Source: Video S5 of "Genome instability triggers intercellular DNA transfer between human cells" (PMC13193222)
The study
The authors induce genome instability in cultured human cells, so that some nuclear DNA ends up in the cytoplasm, for example in micronuclei, and ask whether this DNA has any consequence for nearby cells.

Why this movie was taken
Two populations of RPE-1 cells (hTERT-immortalized, diploid human retinal pigment epithelium) were mixed 1:1. One expresses H2B-GFP (green chromatin), the other H2B-mCherry (red chromatin). Grey is the transmitted-light (DIC) image showing cell outlines. CENP-E and Mps1 inhibitors were added to cause chromosome segregation errors; no cytochalasin D, so cells can migrate. Single panel, 20x objective, thin z-stack shown as a projection, a frame every 5 min; printed clock 0 to 700 min. Scale bar probably 20 µm (value in the matching figure; not printed on the movie).

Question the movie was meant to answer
Over time, where is chromatin of each colour found, inside and outside nuclei, and how does its position relate to the cells around it?

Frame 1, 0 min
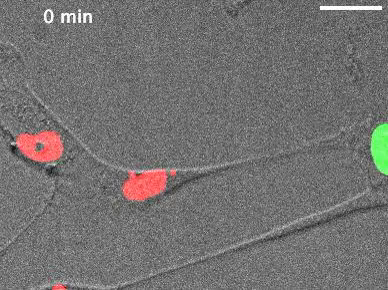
These are RPE-1 cells, flat, migratory epithelial cells that normally keep their diploid genome inside one nucleus. H2B is a core histone, so H2B-mCherry and H2B-GFP mark chromatin and identify which population it came from. In a normal mitosis, CENP-E, a kinesin, carries polar chromosomes to the spindle equator while Mps1 holds the checkpoint until kinetochores attach. Inhibiting both lets cells exit mitosis with misplaced chromosomes, which can be wrapped in their own envelopes as micronuclei. The movie asks whether such chromatin stays in the cell that made it, and the two tags would reveal any that ends up in a neighbour, although free histone exchange would also have to be considered.

All the visible nuclei are in interphase, with no condensed chromosomes. The central H2B-mCherry cell already looks missegregated: its nucleus is irregular, with a small bump on one side and a separate-looking dot beside it, probably a micronucleus, though a thin chromatin link cannot be excluded. The mCherry nucleus to its left is indented, with a round chromatin-poor hole, perhaps a nucleolus or an infolding. The H2B-GFP nucleus, partly out of view, has a smooth outline. Long, thin cell margins run from the mCherry cell toward the GFP cell, so contact is plausible, but no chromatin is seen along them and none is in the other population's cell.

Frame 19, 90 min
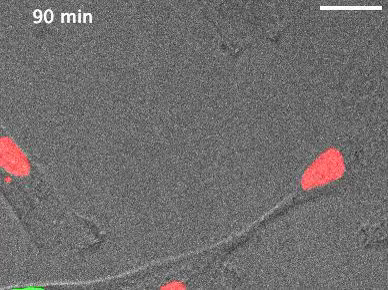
The micronucleated mCherry cell migrates away from where the GFP cell had been, carrying its extranuclear chromatin with it, and then turns back: its nucleus is almost out of view at 80 min and is re-entering by 90 min behind a fresh lamella. The earlier "bump" is better read as a second small body: at 30 min two distinct H2B-mCherry dots sit clear of the main nucleus, which favours two micronuclei, though a fine chromatin link is still possible. As the nucleus turns and changes shape, the dots shift around it within the same cell, probably pushed by nuclear rotation and cytoskeletal forces. At 90 min one dot is visible beneath the nucleus.

The long process toward the GFP cell is no longer evident by 45 min, and that GFP nucleus has also left view. Meanwhile, another mCherry cell crawls in, its nucleus narrowing and then rounding up as it advances with a long tail trailing behind, probably under cytoskeletal squeezing. A GFP nucleus now appears near that tail. No mitosis or cross-population chromatin is seen.

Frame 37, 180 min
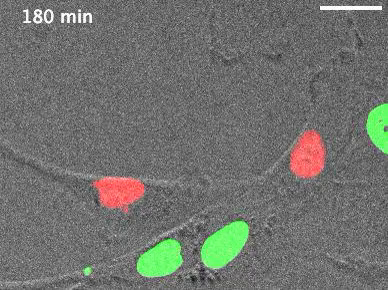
The migrating cells are bringing both populations close together, with extranuclear chromatin present on each side. The micronucleated mCherry cell crawls back behind a broad lamella. Its two dots lie on opposite sides of the nucleus at 105 min, strengthening the case for two micronuclei. They then repeatedly press against the nucleus and separate from it; by 180 min they are hard to resolve from its irregular outline, and contact in projection does not prove fusion.

The earlier tailed mCherry cell leaves; the mCherry nucleus now ahead belongs to a different cell that entered from below.

A round H2B-GFP dot, about 2 µm across if the bar is 20 µm, is first clear at 110 min, between one GFP nucleus that is leaving and others that are arriving. An arriving GFP nucleus slides across its position at 120-130 min, hiding it, and it reappears just behind that nucleus. Until about 160 min it hardly advances as the GFP nuclei crawl on, opening a gap of about 18 µm, and it then follows along a thin cell margin to lie about 16 µm behind at 180 min. It is probably a micronucleus in a stretched GFP cell rear, but overlapping margins and the departing GFP cell leave its host uncertain. The two arriving nuclei share granular cytoplasm, so they may be one binucleate cell or two neighbours. No transfer between populations is demonstrated.

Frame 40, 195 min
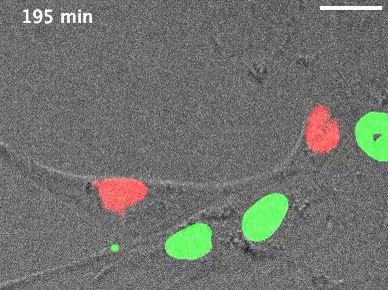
The GFP cell or cells are still crawling forward, and the small H2B-GFP body is being towed along behind. Its gap to the trailing nucleus widens slightly until 190 min, then closes as the body advances about 7 µm in the last 5 min (taking the bar as 20 µm). This lag and catch-up suggests a stretched rear releasing its adhesions and retracting, which favours a micronucleus carried in the GFP cell's tail. The two GFP nuclei draw apart, with granular cytoplasm still between them, so one binucleate cell or two neighbours both remain possible.

The micronucleated mCherry cell barely moves. Its nucleus is drawn into points beneath a smooth, concave edge, probably under actomyosin tension, and the extranuclear bodies remain unresolved from it. The retraction brings the GFP body from about 23 to 11 µm from that nucleus, possibly along or beneath the mCherry cell's margin. This is proximity, not evidence of entry. The other mCherry nucleus advances and becomes notched, probably by mechanical deformation.

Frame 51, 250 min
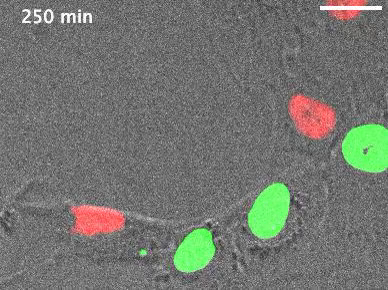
The GFP cell's stretched rear retracts, carrying its probable micronucleus forward about 7 µm by 205 min (taking the bar as 20 µm). The body then slows as the tail shortens and fades. The GFP nuclei stall, then drift back, so by 250 min only about 9 µm separates the body from the edge of the trailing nucleus, and about 10 µm from the edge of the micronucleated mCherry nucleus. From about 215 min it lies in granular cytoplasm within the mCherry cell's apparent outline, just inside its lower margin. With the tail gone and the two cells overlapping, its host is less certain than before. It could be inside the GFP cell, under or over the mCherry cell, or within it; proximity alone cannot show transfer.

From about 230 min the mCherry cell moves away from the GFP cells behind a ruffling lamella. Its nucleus flattens and its lower projection swings round to the leading side, leaving two prongs that point forward. Because the projections turn with the nucleus, they are probably attached lobes or tethered micronuclei, which revives the possible chromatin link.

The other mCherry nucleus loses its notch by about 220 min, as the taut concave margin lets go beside it, supporting mechanical deformation.

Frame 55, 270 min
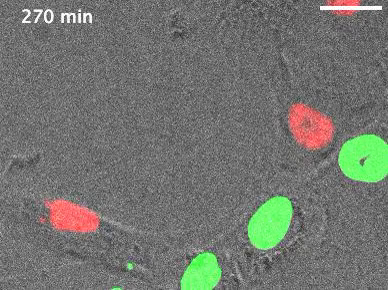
The mCherry cell and the GFP cells are pulling apart, leaving the small H2B-GFP body between them at the mCherry cell's rear. The mCherry nucleus advances about 8 µm and the trailing GFP nucleus retreats about 8 µm at a steep angle to it (taking the bar as 20 µm). The body first drifts slowly, with the GFP nucleus's direction, then from about 260 min turns toward the mCherry cell's direction of travel. It lags both: its gap to the edge of the GFP nucleus grows from about 9 to 16 µm, and to the mCherry nucleus from about 10 to 16 µm. It stays in granular cytoplasm just inside the mCherry cell's lower rear margin.

This weakens the case for a micronucleus still in that GFP cell. The mCherry cell may now hold the body inside its rear or be dragging it on its surface, but a persisting thin GFP-cell process is possible. Another GFP nucleus, just entering view about 8 µm away, offers a third host.

On the mCherry nucleus's leading side, one prong resolves into a separate dot by 265 min, so it was probably a micronucleus rather than a lobe; the other still looks attached.

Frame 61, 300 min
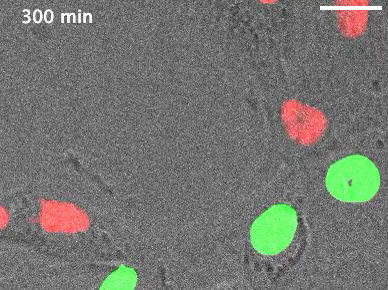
The third GFP cell's nucleus crawls up to the small H2B-GFP body until the two can no longer be told apart, making this cell another candidate host. The body drifts about 3-4 µm (taking the bar as 20 µm) in step with the mCherry nucleus until 280 min, but looks smaller and fainter as the GFP nucleus reaches it. By 285 min it is gone, and a pointed tip on that nucleus occupies its place and persists to 300 min, where it meets a thin line continuous with the mCherry cell's lower margin. The body may be pressed against the nucleus or overlapping it at another height; alternatively, tension may have drawn out the nucleus while the body was lost from view. Fusion and entry into the mCherry cell both remain unproven.

The mCherry cell stalls after about 285 min. At 275-285 min both of its small bodies stand clear of the front of its nucleus, supporting two micronuclei, but by 300 min one is again linked to the nucleus by a faint spike, suggesting a chromatin tether. Another mCherry nucleus comes into view beyond them from 290 min. The trailing GFP nucleus leaves view while its partner stays in its own rim of granular cytoplasm, favouring two cells over one binucleate cell.

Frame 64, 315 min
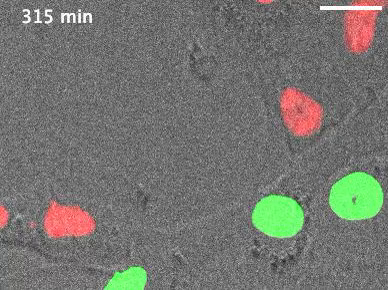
The third GFP cell's nucleus slides about 3 µm past its former tip (taking the bar as 20 µm), and the small H2B-GFP body does not reappear. The tip blunts by 310 min and remains only as a small shoulder by 315 min. This fits a nucleus relaxing after local tension, or a body pressed against or overlapping it and largely masked. No GFP chromatin is visible in an mCherry cell.

The micronucleated mCherry cell's nucleus has reversed and creeps about 2 µm back toward the GFP cells, while the micronucleus on its far side lags, opening a gap of about 2-3 µm. With the faint spike gone, a chromatin tether is less convincing, though a link too thin to detect remains possible. Another mCherry nucleus sits about 7 µm beyond this micronucleus, so position alone does not fix its host. The other prong still moves with the nucleus as an attached point.

Elsewhere, a GFP nucleus widens and moves away from its granular cytoplasm, probably repositioned by cytoskeletal forces. A second GFP nucleus approaches the level of the first, while the nearby mCherry nucleus withdraws ahead of a straight, apparently tensed margin. No cell enters mitosis.

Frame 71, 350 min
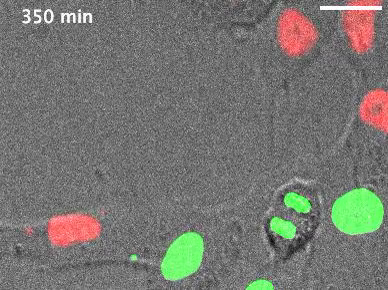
A GFP cell now divides, the first mitosis seen here, and does so fast. Its nucleus is intact at 330 min. By 335 min its chromatin is drawing in around a chromatin-poor centre, by 340 min it has condensed and the cell is rounding up, by 345 min an imperfect plate has a clump protruding at one end, and by 350 min two chromatin masses lie about 9 µm apart (taking the bar as 20 µm). So anaphase comes within 20 min of an intact nucleus; untreated HeLa cells were seen segregating about 40 min after envelope breakdown (PMC4673239). Mps1 inhibition probably removed the checkpoint delay, and the clump fits chromosomes left unaligned without CENP-E. No lagging chromosome is visible between the masses, so the clump probably joined one of them, making unequal segregation possible.

The small H2B-GFP body reappears by 340 min at the rear of the third GFP cell's nucleus, on a thin line. Its gap widens from about 3 to 8 µm as that nucleus advances, so it was masked or out of focus rather than fused. The line is continuous with the mCherry cell's lower margin, so it could be a GFP tail lying along that margin or the margin itself, and the body's host stays open.

The mCherry nucleus loses its attached point, and a faint dot appears at its opposite side at 350 min, possibly the second micronucleus.

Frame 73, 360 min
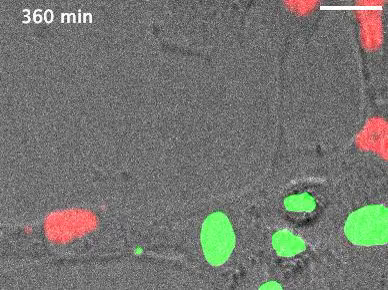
The GFP cell completes its division externally within about 5 min: by 355 min two rounded daughters replace the single mitotic outline, and their chromatin masses have moved from about 9 to 13 µm apart (taking the bar as 20 µm). By 360 min both masses have broadened, probably as chromatin decondenses and nuclei re-form, and one daughter is flattening sooner than its sister. Both new nuclei look irregular, but neither has a separate micronucleus, so any missegregated chromosomes are probably inside them.

The third GFP cell's nucleus moves ahead about 13 µm while the small H2B-GFP body advances only 2-3 µm, so their gap grows to about 19 µm. The body stays on a thin process that still points toward this cell, consistent with a micronucleus stranded in a stretched tail. That line also continues beneath the mCherry cell, so neither host nor transfer is settled.

The mCherry nucleus barely moves. The faint dot persists opposite its rear micronucleus, strengthening the case for a second one.

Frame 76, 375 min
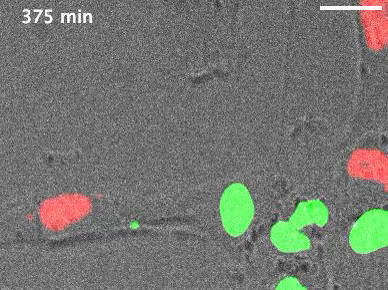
The newly formed GFP nuclei expand and come back together as the sister cells flatten. By 365 min both are bent and their gap is narrowing; from 370 min they touch in projection around a shared pocket of granular cytoplasm. Two rounded daughters had been visible after anaphase, so respreading sisters with overlapping nuclei are the simplest reading, but with no boundary visible between them a bridge too thin to see, or a regressed furrow leaving one binucleate cell, cannot be excluded. The bent shapes fit envelopes re-forming around scattered chromosomes.

The small H2B-GFP body stays about 15 µm from the mCherry nucleus (taking the bar as 20 µm), shifting in much the same direction as that cell's lower margin, while its gap to the third GFP nucleus grows to about 27 µm. It sits where two thin lines converge from the GFP side, so it may be at a GFP tail's tip, adhering to the mCherry cell, or inside it. Transfer remains unproven.

Both mCherry dots travel with their nucleus, supporting two micronuclei in that cell.

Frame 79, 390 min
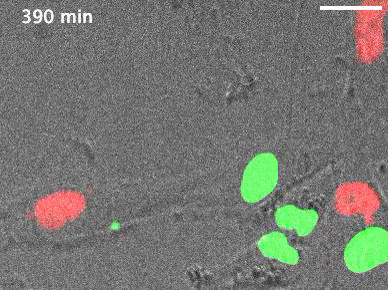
The small H2B-GFP body now moves with the micronucleated mCherry cell and against the third GFP cell, one of its possible hosts. It moves about 6 µm toward the mCherry nucleus (taking the bar as 20 µm), fastest in the last 5 min, while the third GFP nucleus crawls about 13 µm the other way, stretching their gap from about 27 to 42 µm. A retracting GFP tail should pull its cargo toward its own nucleus, so a pull from the mCherry cell's rear margin is more likely. The two converging lines fade to one thin line still running toward the GFP side. A residual GFP process is therefore possible, and the body may be stuck to the mCherry cell or inside it.

The sister GFP nuclei separate again by 390 min, both lobed, so their contact was not fusion; two sisters or, less likely, one binucleate cell remain possible. A different mCherry cell has moved in beside them, and its nucleus carries a stalk-like protrusion, probably a nuclear bleb or attached micronucleus.

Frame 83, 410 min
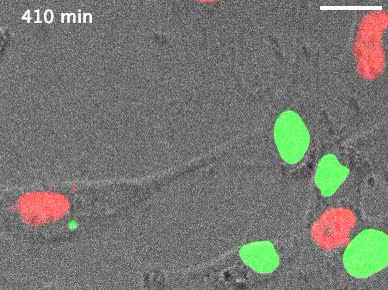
The micronucleated mCherry cell now has the small H2B-GFP body close beside its nucleus. The body moves inward about 7 µm in the first 5 min (taking the bar as 20 µm), then slows and from about 400 min roughly keeps station beside the nucleus, which drifts the same way. By 410 min only about 3-4 µm separates them, within that cell's apparent outline. Fast travel followed by a perinuclear stop fits rear retraction or dynein-driven inward transport, perhaps after uptake, but cortical flow could carry a surface-bound body similarly. The third GFP nucleus moves about 17 µm away, and the line from the body is no longer clear. A trailing GFP tail is now unlikely, so transfer to the mCherry cell is probable, though internalization is unproven.

The sister GFP nuclei move about 35 µm apart, favouring two daughter cells over one binucleate cell. The newly arrived mCherry nucleus still carries its stalk at 395 min; from 400 min that side lies against a large GFP nucleus, which probably hides it, so its loss cannot be inferred.

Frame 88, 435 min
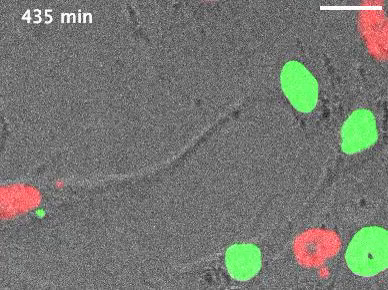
The micronucleated mCherry cell migrates away from the GFP cells and carries the small H2B-GFP body with it, strengthening the case for transfer. The body travels about 11 µm (taking the bar as 20 µm) alongside the mCherry nucleus, catches up as that nucleus slows after 425 min, and nearly touches it by 435 min. The nearest visible GFP nucleus is now more than 60 µm away. One long process still runs toward a GFP cell, but the body lies about 10 µm off it, making a GFP tail unlikely. Dynein-driven transport could hold an internalized body near the nucleus; attachment to the cell surface remains possible. One of the cell's own micronuclei lags several micrometres behind.

The stalked bud on the newly arrived mCherry nucleus is in view again from 420 min, as a rounded knob on a neck, once the overlapping GFP nucleus moves clear. Its persistence makes an attached micronucleus or stable nuclear bud likelier than a transient bleb.

The sister GFP nuclei are now about 56 µm apart, further supporting two daughters, and their outlines become smoother.

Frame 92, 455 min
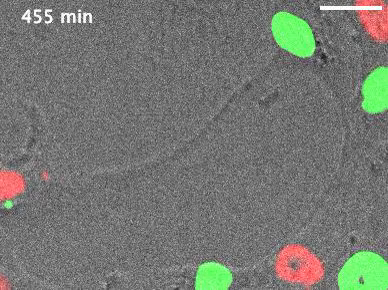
The micronucleated mCherry cell keeps the small H2B-GFP body beside its nucleus as it migrates further, so continued association favours transfer, though internalization is still unproven. The body travels about 11 µm (taking the bar as 20 µm), fastest between 440 and 450 min, while the nucleus's visible rear edge advances only about 5 µm. The body therefore slides forward along the nuclear flank, perhaps by dynein-driven transport, nuclear rotation or cortical flow; the rest of the nucleus is out of view. The cell's own micronucleus lags about 6 µm behind that edge, so the two bodies are not moving as one.

The third GFP cell's nucleus moves about 17 µm farther away, yet the long process toward it fades without the GFP body moving that way, further weakening a GFP tail.

One presumed GFP daughter nucleus develops a small rear lobe from 440 min; mechanical deformation or unevenly packaged chromosomes could explain it. The mCherry nucleus with the stalked bud carries it toward the edge of view.

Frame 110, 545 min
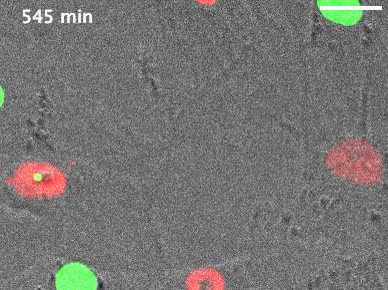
The micronucleated mCherry cell still keeps the small H2B-GFP body, which now lies within its nuclear outline, strengthening the case for transfer. The body leaves view by 465 min, and a matching one reappears on the same nuclear flank at 485 min, so it is very probably the same body. The nucleus has turned round and creeps back toward the centre of the field; the body moves the same way about twice as fast, crosses the nuclear edge at about 510-515 min, and shifts further inward.

Dynein-driven transport or nuclear rotation could tuck an internalized body over, under or into a fold of the nucleus. The dark patch beside it could be a dent that excludes chromatin, or DIC relief from a refractile body. In projection, overlap proves neither nuclear entry nor fusion, and a body on the cell surface would look similar.

The cell's own micronucleus on the near side stays outside the nucleus and dims. The nucleus also pales somewhat, so focus or bleaching explains part of this, though histone loss is possible. From about 525 min the far end of the nucleus is in view and carries a small point, perhaps the other micronucleus attached there. A GFP cell migrates closer beneath without drawing the body toward it. No mitosis is seen.

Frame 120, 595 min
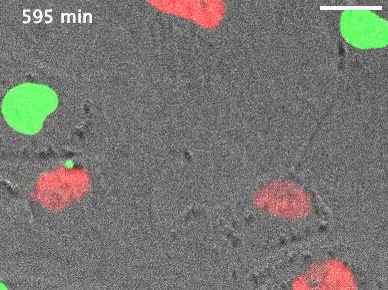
The mCherry cell's nucleus and the small H2B-GFP body are sliding off each other, so the body had been above, below or in a fold of the nucleus, not built into it. The body crosses the nuclear edge between about 560 and 580 min and by 595 min sits just outside, nearly touching. Clear of the nucleus, it shows no obvious H2B-mCherry, giving no evidence of fusion or substantial histone exchange. The dark patch travels with it and leaves no lasting hole, so it is better read as relief from a refractile body or vacuole than as a nuclear dent.

Both move the same way overall, about 8 µm for the nucleus and 11 µm for the body (taking the bar as 20 µm). The nucleus turns only slightly, so in-plane rotation does not explain the separation; motor transport or cortical flow might.

A GFP cell crawls in, its granular cytoplasm nearing the body, so capture or pull by that cell is possible. Transfer remains likely, internalization unproven. No mitosis is seen.

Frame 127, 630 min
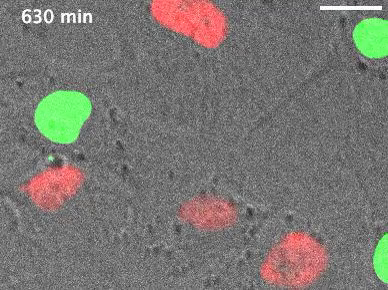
The small H2B-GFP body is still associated with the micronucleated mCherry cell, but it is now clear of that cell's nucleus and squeezed between it and the arriving GFP cell's nucleus. It slides about 6 µm (taking the bar as 20 µm), mostly along the mCherry nucleus, which drifts about 2-3 µm the same way. The GFP nucleus moves about 11 µm in roughly the opposite direction, so there is no sign of simple recapture. Yet the body ends only about 2 µm from the edge of the mCherry nucleus and 5 µm from that of the GFP nucleus, and the overlapping cytoplasm leaves its host less certain.

The H2B-GFP spot shrinks and dims from about 615 min, most strongly by 625-630 min, at the rim of a refractile structure travelling with it. Compaction or degradation within an endosome-like vacuole after uptake is possible, but so are focus change, bleaching or histone loss.

The mCherry nucleus keeps the small point on what is now its leading side. Its persistence fits an attached micronucleus or lobe, although cytoskeletal tension may sharpen it. The paler mCherry cell crawls about 24 µm closer, bringing another potential contact. No mitosis is seen.

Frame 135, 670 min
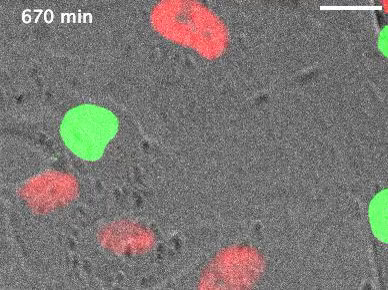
The small H2B-GFP body shifts with the micronucleated mCherry cell rather than with the GFP cell passing it, so it still probably belongs to, or sticks to, the mCherry cell. It moves about 3 µm one way by 645 min (taking the bar as 20 µm), then about 2 µm back by 670 min as the mCherry nucleus also reverses, while the GFP nucleus keeps going, about 10 µm in all. Recapture by that GFP cell is therefore less likely, though overlapping cytoplasm still leaves inside versus surface unsettled.

The body's H2B-GFP signal falls almost into the noise by 670 min. It dims and partly recovers on the way, and the refractile structure also loses contrast at the end, so a height change explains at least part of this. Histone loss or breakdown in a vacuole may lie beneath it, but is not shown.

The small point on the mCherry nucleus blunts by 670 min; tension may have eased, or an attached micronucleus may have turned over or under the nucleus. The paler mCherry cell crawls about 28 µm closer. No cell divides.

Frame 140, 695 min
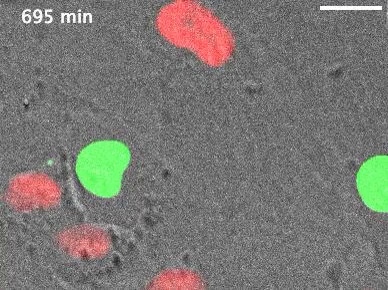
The small H2B-GFP body stays with the micronucleated mCherry cell as the GFP cell passes, so transfer remains the best reading late in the movie. It shifts only 2-3 µm (taking the bar as 20 µm) and stays about 3-5 µm from the mCherry nucleus, which moves about 5 µm. The GFP nucleus travels about 12 µm past, widening its gap to the body from about 4 to 7 µm. From 680 min a ridge sharpens along the GFP nucleus, probably a thickened or ruffling cell margin, and the body lies on the mCherry side. If the ridge is the GFP cell's border, recapture is unlikely, but overlapping cells could hide the true boundary.

The H2B-GFP spot is distinct again from 685 min, so its earlier near-loss partly reflects height or focus. It recovers only partly, to roughly a fifth of its level at 600-610 min, so bleaching, histone loss or breakdown cannot be excluded. Inside versus surface remains unsettled.

The paler mCherry cell crawls about 14 µm closer. No cell divides.

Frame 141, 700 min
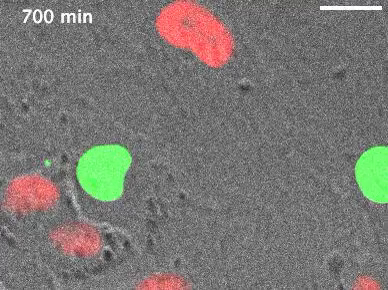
The micronucleated mCherry cell ends the movie with the small H2B-GFP body still beside its nucleus. Over these 5 min both shift about 1 µm the same way (taking the bar as 20 µm), staying about 4 µm apart, while the GFP nucleus moves about 1 µm in a different direction and its gap to the body widens slightly to about 8-9 µm. The ridge still runs between the body and that nucleus, again arguing against recapture. The H2B-GFP spot brightens more than twofold in this single step, far faster than new histone could be supplied, so height or focus accounts for much of the earlier dimming. The paler mCherry cell creeps about 3 µm closer; no cell divides.

The body has now accompanied this cell for about 290 min, through migration, reversals and passing GFP cells, so transfer between populations is the best reading. Engulfment or release from a GFP tail could explain it, but neither was seen, and internalization remains unproven. The body was already present before the only division seen, so its origin in missegregation is inferred. H2B-GFP suggests chromatin, but does not show intact or active DNA, and no fusion with the mCherry nucleus is seen.

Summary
RPE-1 cells normally keep their genome in one nucleus, but chromosomes missegregated in mitosis can be wrapped into micronuclei. H2B-mCherry and H2B-GFP report which population chromatin came from. At 0 min an mCherry cell already has extranuclear chromatin, probably two micronuclei, which stay with it as it crawls. From 110 min a small H2B-GFP body, about 2 µm across if the bar is 20 µm, lies among GFP cells; it lags behind their nuclei, is towed after them to about 205 min, then lies within the mCherry cell's apparent outline as the GFP cells back away (215-275 min). It is hidden by or lost beside a third GFP nucleus at 285-335 min, then lies on a thin line continuous with the mCherry cell's margin (340-375 min). From 375 to 410 min it moves toward the mCherry nucleus while the third GFP cell crawls the other way. It then accompanies the mCherry cell to 700 min, overlapping its nucleus at about 515-575 min before separating again. One GFP cell divides rapidly (335-355 min), probably because Mps1 inhibition removed the checkpoint delay. Migration thus brings cells together and pulls them apart, leaving GFP chromatin with an mCherry cell.

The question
Partly answered. Most chromatin stays in nuclei. mCherry chromatin also lies in probable micronuclei beside its own nucleus (0, 375 min), and none is seen in a GFP cell. One H2B-GFP body begins among GFP cells (110-180 min), sits on a thin line between the populations (375 min), and ends perinuclear in or on an mCherry cell (410-700 min). Transfer between populations is the best reading, because the body follows that cell through reversals while GFP cells leave or pass. Which GFP cell gave it, and whether the hand-over came near 205-275 min or only by 410 min, is not resolved. The overlap at 545 min does not show nuclear entry, since the two later separate. Projection cannot distinguish internalization from surface attachment. The body's formation was not seen, and one event gives no frequency.

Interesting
1. The body lagged behind and was towed by GFP cells (140-205 min), then parted from them while lying on or in the mCherry cell's rear. Migration may strand micronuclei in tails or migrasome-like remnants that neighbours pull off; migrasomes form on retraction fibres, measure 0.5-3 µm in NRK cells and can be taken up by neighbours (PMC9023195). A thin bridge between cells is another route: in a separate movie of this study (supplement-10), an H2B signal travels along a thin tube joining two cells. Moderate confidence in stranding, low in mechanism. Test: membrane and TSPAN4 markers in donors; block migration or contractility.

2. The body moved quickly inward, stayed near the nucleus, and travelled with a refractile structure (about 515-665 min). It may sit in an endosome-like vacuole moved by dynein. Low confidence, since cortical flow could move a surface-bound body. Test: recipient membrane label, Rab7/LAMP1, dynein inhibition, correlative electron microscopy.

3. Outside the nucleus, the body stayed GFP-positive without obvious mCherry for hours, suggesting a barrier to recipient histones. Its GFP fell at 615-670 min but rebounded by 700 min, so much of that loss was height or focus. Low to moderate confidence, because weak mCherry could be missed and no DNA label was used. Test: DNA dye, lamin B1 and a membrane-rupture reporter, with quantitative two-colour imaging.

